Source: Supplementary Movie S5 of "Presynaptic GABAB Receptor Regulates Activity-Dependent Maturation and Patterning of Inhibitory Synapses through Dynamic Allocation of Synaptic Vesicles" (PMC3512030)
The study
The authors film axons of parvalbumin (PV) inhibitory basket neurons in cultured slices of mouse cortex, and use drugs and gene deletion to test what GABAB receptors on these axons do while inhibitory synapses form.

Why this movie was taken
It shows the GABAB receptor knockout condition, in slices from GABAB1flx/flx::PV-ires-Cre mice, where the GABAB1 gene is deleted in all PV neurons. Cells were transfected at about equivalent postnatal day 15 with synaptophysin-GFP (marks synaptic vesicle clusters, seen as bright puncta) and mCherry, and imaged by two-photon microscopy at day 19. Only the GFP signal is shown, in greyscale, in one panel. No drug is mentioned. Each frame is a maximum projection of a Z-stack, 1 min apart, from 0 to 59 min (clock printed). No scale bar; acquisition was about 70 nm per pixel, but the scale of this file is not stated. A control neuron is shown in a separate movie.

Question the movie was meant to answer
How do the synaptophysin-GFP puncta in axons lacking GABAB receptors behave over an hour, compared with control axons?

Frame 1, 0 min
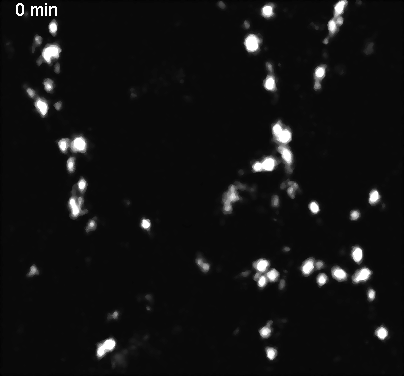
PV basket neurons are building inhibitory synapses here: their axons branch through the cortex and form boutons, mostly on the cell bodies and proximal dendrites of pyramidal neurons. Synaptophysin is a synaptic vesicle membrane protein, so each GFP punctum reports a vesicle cluster, either at a bouton or in a packet travelling along the axon; it does not prove a working synapse. In other developing axons, motors carry such packets, and boutons gain, lose and exchange vesicles. Released GABA can also act back on axonal GABAB receptors, Gi/o-coupled receptors that typically curb calcium entry and transmitter release. These PV neurons lack GABAB1, a subunit needed for functional receptors, so the film asks whether losing that feedback changes how vesicle clusters move, persist or disappear.

At the start, the axons already hold many vesicle clusters. Large, bright puncta, probably vesicle-rich boutons, lie in strings that suggest axon branches, although the axon itself is not shown. Smaller, dimmer puncta between them could be young boutons, transport packets or clusters at the edge of the imaged depth. Some bright puncta touch, perhaps as neighbouring boutons or as overlap in the projection. Receptor loss has therefore not prevented vesicle clustering, but one time point cannot show which clusters are stable.

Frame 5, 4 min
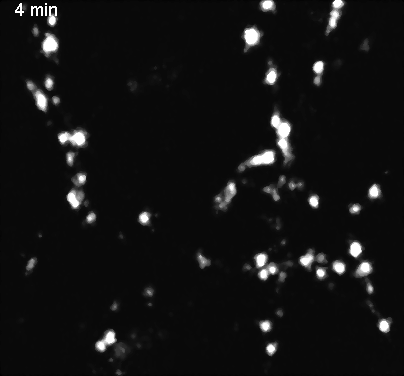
The axons are holding on to their large vesicle clusters while reshaping them and moving smaller amounts of vesicle material around them. Nearly all the bright puncta keep their places relative to neighbours, as expected of boutons that retain a vesicle pool; the shared shift of the field is slice drift. One central bouton pair changes most: by 2 min its compact cluster extends a tapering tail toward a dim neighbour, and the tail is still there at 4 min. Vesicles are probably spreading out of the bouton along the axon, though a passing packet joining it would look similar.

The dim puncta just below are less settled, splitting and regrouping from minute to minute. That fits small mobile packets, too fast to track reliably at one frame per minute. Near the lower right, a small punctum dims as faint signal appears between it and the next bouton, possibly vesicles in transit. Without GABAB receptors, vesicle traffic clearly continues, but whether it exceeds control levels needs the control movie.

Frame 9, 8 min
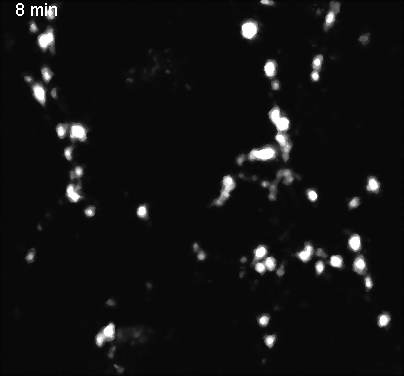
The axons keep their large boutons anchored while the vesicle pools within and between them loosen, tighten and shift within minutes. The central bouton pair keeps its tail through 6 min, then by 7 min is compact again, with the dim neighbour standing apart as it did before the tail formed. The spread was therefore temporary: vesicles probably returned to the pool or moved on, and the neighbour may be a regular pausing place rather than a packet newly left behind. The elongated cluster beside it tightens by 7 min and spreads out again by 8 min, so a single tail does not mean a bouton is dispersing.

Vesicle material also appears between boutons. At 5 min a thin streak briefly links two groups in the lower row, consistent with transit along a shared axon. Below a bouton on the upper branch, a faint smear at 7 min becomes a distinct small punctum at 8 min, either budded off or a packet pausing. The dim central puncta still regroup without forming a bright cluster. Large boutons thus persist without GABAB receptors, at least over these minutes.

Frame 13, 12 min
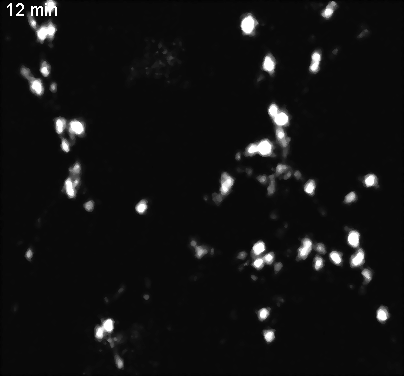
The axons keep their main boutons while feeding small vesicle packets through the stretches between them, some apparently passing from one bouton toward the next. The clearest candidate is in the dim central group: at 10 min an elongated cluster reaches toward the bright bouton to its right, at 11 min it has shrunk while that bouton briefly elongates, and by 12 min the bouton is compact again with a faint speck beyond it. A packet probably reached the bouton, though one frame per minute cannot show whether it stayed, passed through or turned back.

The small punctum below the upper-branch bouton fades by 10 min, so it was transient, probably a mobile packet rather than a new bouton. From 8 to 11 min, faint beads span the gap between the left-hand string and the lone small punctum below it, and at 10 min a fainter file runs from the small elongated cluster to the lower row, so both gaps probably contain axon branches. Below the lower-left pair, slice drift brings a bright punctum fully into view by 10 min. It was already bright when the edge of the field reached it, so this is an existing cluster, not one newly filling. No large bouton is clearly lost.

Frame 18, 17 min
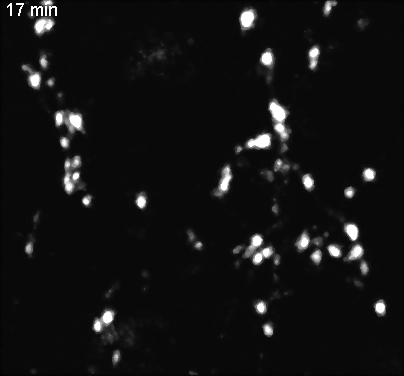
The axons are sending more vesicle material along stretches that earlier held only occasional faint puncta. From 13 min, a file of puncta runs from the dim central group toward the bouton cluster in the lower row, and its spots change position and brightness every minute through 17 min. This suggests one axon branch joins the two groups, although overlapping axons could look similar. Direction cannot be read there, because individual packets cannot be matched between frames.

On the right, a speck lies from 14 min between the bouton beyond the central group and the uppermost right-hand bouton. It brightens at 15 min, and by 17 min material has drawn out into a streak touching that uppermost bouton, which suggests net movement toward it if this is the same packet. The isolated bouton left of centre has a faint trail beneath it at 16 min that is gone at 17 min. In the left-hand string, an elongated cluster resolves into several smaller puncta, probably by redistribution of its vesicles.

A small punctum reappears below the upper-branch bouton and is distinct at 16 min, so that spot may be a repeated stopping place. The punctum below the lower-left pair persists, favouring a bouton over rapid transit. The large boutons remain, so these GABAB-deficient axons still combine stable vesicle pools with mobile traffic.

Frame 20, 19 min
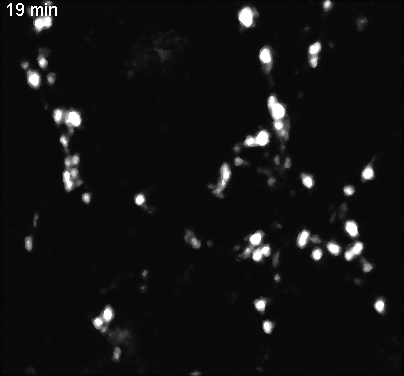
The axons are passing small vesicle packets through sparsely filled gaps, which hints at which boutons share a branch. At 18 min a trail joins the small elongated cluster in the middle of the field to the lower-row group, clearer than the file seen there at 10 min; by 19 min only a dim punctum remains in the gap. The isolated bouton left of centre then puts out a tail toward that same small cluster, so all three probably lie along one axon, although overlap in the projection could mimic this.

The central bouton pair stretches toward its dim neighbour again at 18 min and tightens by 19 min, much as it did earlier, favouring repeated exchange over progressive dispersal. Just beyond, a small punctum brightens toward the elongated cluster, whose far end is fraying. The distinct punctum on the path from the central group to the lower row has gone, leaving only faint signal: that traffic comes in bursts. On the right, by contrast, several puncta now gather just above the uppermost bouton. The large boutons still persist.

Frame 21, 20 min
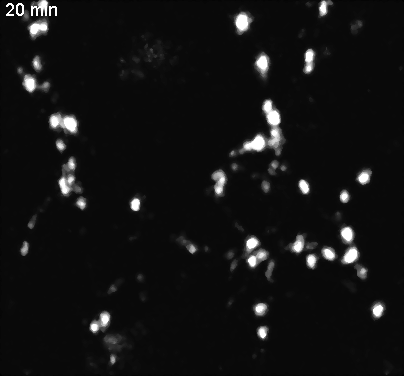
The axons are pulling some vesicle pools together while others loosen, all within a minute. The elongated cluster has lost its frayed end and condensed into a hooked body with two lobes, so the fraying was not the start of its dispersal; a faint streak now lies between it and the lower row. The central bouton pair does the opposite, stretching a tapering tail toward its dim neighbour for at least the third time, which again favours repeated exchange. The small punctum below that tail has dimmed.

In the lower row, one bouton of the cluster dims and the small punctum on its flank is gone, while two faint puncta now lie just outside. Vesicles probably left the cluster in small packets, but the view was re-centred during this minute, so a small change in depth could also dim it. The isolated bouton left of centre has lost its tail and is no smaller; because its core is clipped at full brightness, a small loss would not show. Without GABAB receptors, the large boutons still hold their places.

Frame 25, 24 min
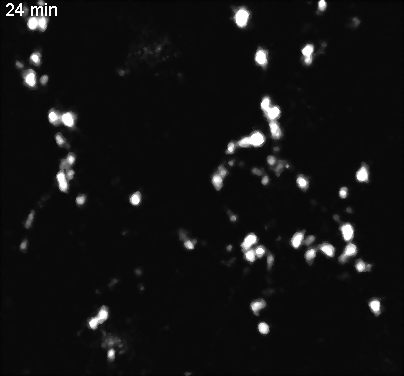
The axons are exchanging vesicles along a chain of boutons, and one small site gains material. The central bouton pair draws out at 21–22 min, and by 23 min it forms a beaded arc reaching the elongated cluster. By 24 min the middle bead has drawn back toward the main bouton, leaving the once-dim neighbour as a separate punctum about three times brighter than before. Repeated exchange can therefore leave vesicles at a new position, though whether that punctum will last is unknown. A punctum lies below the elongated cluster at 21 min and a file links the two at 22 min; by 24 min the cluster has lost about a fifth of its signal, mostly at its upper end, so it probably lost some vesicles along the branch toward the lower row.

At 22 min a thin trail also runs from the dim central group through the bright bouton to its right and on toward the right-hand boutons, supporting a shared axon there. The upper of the two boutons below the lower row flares sideways at 23 min and then partly rounds up. Without GABAB receptors, most large pools still stay anchored amid this traffic.

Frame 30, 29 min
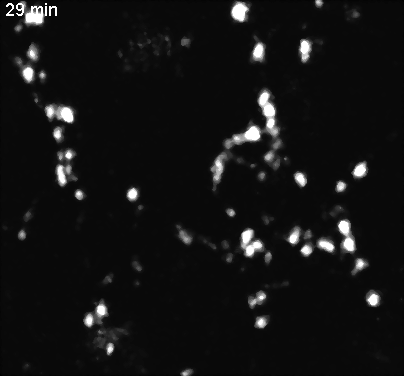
The axons are spreading vesicle pools along the chain of boutons in the middle of the field while filling another site. The central bouton's tail breaks into beads at 25–26 min, becomes a nearly continuous streak by 27 min, and is still there at 29 min, a longer-lasting spread than its earlier brief excursions. The separate punctum at its end is absorbed into this streak. The elongated cluster stretches as well, and its lower tail is longest at 27 min, when the punctum on the path to the lower row has almost vanished. A punctum is back there at 28–29 min, probably refilled from the tail, though it could be a different packet.

On the right, the small bouton below the right-hand pair rounds up and holds about half as much signal again as over the first 23 min, so weak sites can gain as well as lose. The small elongated cluster left of the lower row scatters at 25–26 min, then only partly regathers, with a faint trail toward that row, so weaker pools seem less firmly held. Dim beads now join the upper string to the central group. Most of the brightest boutons still keep their places.

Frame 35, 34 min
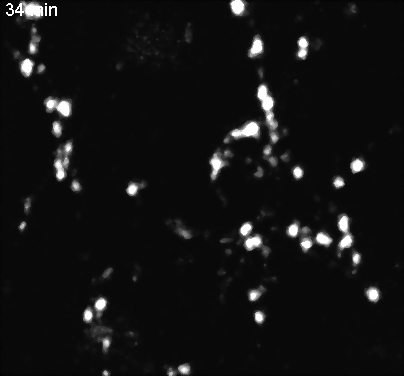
The axons are linking neighbouring vesicle pools into brief bridges that break and leave material redistributed. The central bouton's streak separates into beads by 31 min, then at 33 min a continuous bridge joins it to the elongated cluster. By 34 min the bridge has thinned, and that cluster has a brighter core and more total signal than at 28–30 min, so vesicles were probably delivered to it. On the path to the lower row, the punctum smears into a streak at 30 min, vanishes, returns at 32 min and fades again, which fits a pausing place for packets better than a new bouton.

On the right, a thin trail at 32 min runs from the bouton beyond the dim central group toward the right-hand boutons. Material just above them condenses against the uppermost bouton at 33 min and has dimmed by 34 min, so some probably merged or moved on. The bouton below the right-hand pair keeps its added vesicles to 33 min and begins to fade at 34 min. The small elongated cluster left of the lower row regathers at 31 min, then spreads and dims, again showing a loosely held pool. The large boutons still persist.

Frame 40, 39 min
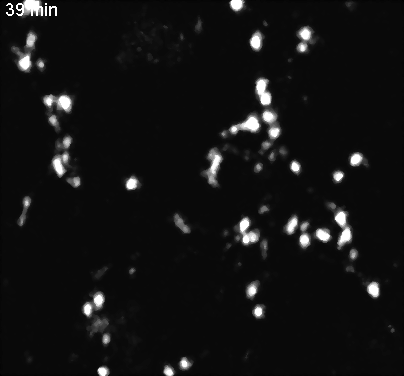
The axons are redistributing vesicles between neighbouring sites, so some pools fill while others drain. In the upper string, the loose beads below the bright pair gather by 39 min into two compact puncta, and this stretch gains about a third in signal within the last minute. The bright pair above has lost about a tenth of its displayed signal since 36 min, so it may have supplied some, though how long the puncta last remains to be seen. The bouton below the right-hand pair does the reverse: it smears into a dim streak at 35–36 min and is left as a small, faint punctum. It loses the vesicles it had gained from 24 min and falls slightly below its starting level, so that filling was temporary.

Material returns above the uppermost right-hand bouton at 35 min, and the thin trail from the bouton beyond the dim central group reaches that bouton again at 37–38 min, strengthening the case for a shared branch. The elongated cluster extends a tail toward the lower row at 35 min, which detaches and then shortens back into a knob by 37–38 min. Its bright core spreads but its total signal stays high through 39 min, so it has kept the material it gained. The small elongated cluster left of the lower row regathers into a rod.

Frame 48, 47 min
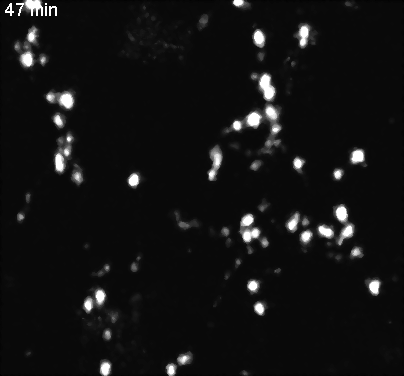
The axons are draining their weaker vesicle pools along the branch while the brightest boutons mostly hold. The rod-shaped cluster below the left-hand string breaks into a file of beads at 40 min, stretches toward that string at 43 min and ends as two small puncta. The small elongated cluster left of the lower row also frays, falling to less than half its usual signal at 45 min and leaving a dim remnant that trails toward that row. In the upper string, the lower of the two newly compacted puncta smears by 42–43 min, yet the stretch as a whole keeps its added signal through 47 min, so its vesicles have shifted locally rather than left.

Material above the uppermost right-hand bouton joins it at 40 min, then puncta lie progressively farther back along the trail at 41–43 min and are gone by 45 min, so some vesicles may have returned toward the bouton beyond the central group. The depleted punctum below the right-hand pair rises unevenly toward its starting level from about 42 min, and a thin trail at 44 min runs toward the lowest right-hand bouton. The bead beside the central bouton is now a bright, separate punctum, possibly a more lasting site. Faint puncta also mark a path leading down from the lower row, probably another axon stretch carrying packets.

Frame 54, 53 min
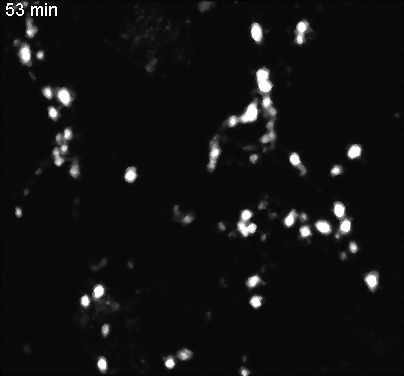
The axons are spreading vesicles out of mid-sized pools into the branch while the brightest boutons still hold. In the upper string, the bouton just below the bright pair smears and breaks up, and by 53 min it and its neighbour form a dim beaded chain running into the central group. The vesicles gathered there at 39 min therefore stayed for more than ten minutes before this stretch fell back, by 53 min, below its level before that gain. In the left-hand string, the bright lower cluster divides into several smaller puncta, and from 50 min faint beads again link it to the small punctum further down, supporting a shared axon. The small elongated cluster left of the lower row recovers most of its signal from 48 min.

The bouton beyond the dim central group keeps exchanging material along the branch to the right-hand boutons: a thin trail at 49 min, a beaded tail at 51 min, a small separate punctum at 52 min and a short hooked tail at 53 min. These look like departures, but arrivals would look the same, and the bouton shows no visible loss. The bead beside the central bouton persists, which favours a lasting site, although a bridge now joins them and the central bouton itself has stretched toward the upper string.

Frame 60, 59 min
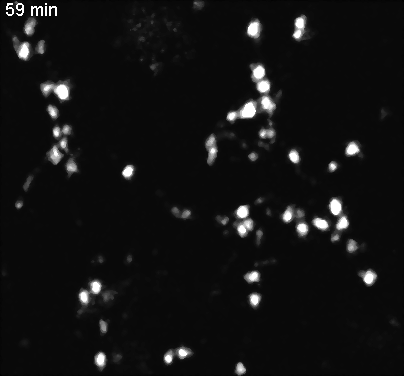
The axons end the hour still trading vesicles between sites, and several dispersed pools gather again. In the upper string, the dim chain below the bright pair stays spread until 57 min, thickens near its top at 58 min, and by 59 min has resolved into a brighter bouton and two small puncta lower down. The dispersal seen at 53 min was therefore partly reversible, and vesicles probably reassemble at favoured sites along the axon.

The bead beside the central bouton still holds. The elongated cluster has about 30% less signal from 54 min than it averaged earlier, a loss that precedes the breaking, by 59 min, of a faint arc joining it to the bead. The bouton below the right-hand pair fills again at 55–58 min and is falling by 59 min. At 54 min a beaded trail joins the isolated bouton to the remnant left of the lower row, strengthening the case for a shared axon; the remnant then settles into two puncta.

Over the hour, axons without GABAB receptors kept most of their brightest boutons while weaker pools spread, split and refilled. Weaker anchoring or freer exchange after receptor loss could explain this, but only the control comparison can test it.

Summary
PV basket axons keep synaptic vesicles clustered at boutons and also move small vesicle packets between them. Synaptophysin-GFP reports both pools. Here the axons lack GABAB1 and so cannot sense released GABA through GABAB receptors. The largest clusters that stayed in view mostly held their places relative to neighbours through 59 min, so holding a large pool does not require this receptor at this stage; clusters begun before the gene was deleted are not tested. Weaker pools were fluid. The central bouton repeatedly put out tails and beads, most persistently at 25–29 min. Trails at 15–19, 22, 32, 37–38 and 49–53 min probably carried packets along shared branches, on the right perhaps in both directions (toward the uppermost bouton at 14–17 min, away from it at 41–43 min). The bouton below the right-hand pair filled by about half at 24–33 min, drained at 34–39 min, partly recovered from 42 min and filled again at 55–58 min. In the upper string, a gain made at 39 min lasted to about 50 min, dispersed by 53 min and partly regathered by 59 min. Vesicles therefore appear to be redistributed among favoured sites. In cultured hippocampal neurons, synapses likewise share a mobile pool, exchanging about 4% of their vesicles per minute [PMC2908741].

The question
The movie answers this partly. Of the bright puncta present at the start, 29 of 37 could be followed for 49 min, while none of the 11 dimmest could. The same tracking followed 42 of 50 bright puncta in the control movie, 42 of 60 after actin depolymerization, and 51 of 55 in receptor-lacking axons given cofilin(S3D), which stabilizes actin. Receptor-lacking axons thus fall slightly below control, in the direction of less stability, but a gap this small from one field each could be chance. New puncta appeared more often than in control (about 0.13 against 0.08 per existing punctum per minute), yet depolymerized axons scored no higher than control, so this measure is weak. The authors' caption for the cofilin(S3D) movie calls knockout puncta unstable; this field alone does not establish that. The control is a day younger and displayed differently. Bright cores are clipped at full brightness, slow depth drift is possible, one-minute sampling hides packet identity and speed, and without mCherry axon continuity is inferred.

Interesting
First, stability follows pool size: bright clusters stay while weaker ones spread, in the control as well. Established boutons may anchor vesicles more firmly; in hippocampal GABAergic axons, strong exchange between immature boutons has been taken as a sign of weak anchoring [PMC3693093]. Dim puncta also fluctuate more simply because they hold less signal. Test with active-zone and gephyrin markers and bleaching recovery in both genotypes.

Second, the bead beside the central bouton may not be new. A touching partner is present at 0 min, and by 59 min the bead sits farther out. The site beyond it, faint at first, filled at 23–31 min and then emptied. Two pools may have separated and absorbed a third. Fairly sure of the rearrangement, unsure of its source; photoactivated synaptophysin would trace it.

Third, a rounded patch of fine, dim specks between the left and upper strings widens over the hour, and a similar patch lies beside the lower-left pair. These could be cell bodies with autofluorescent granules coming into the imaged depth, or very fine vesicle material. Low confidence; emission spectra, untransfected slices and a soma stain would decide.

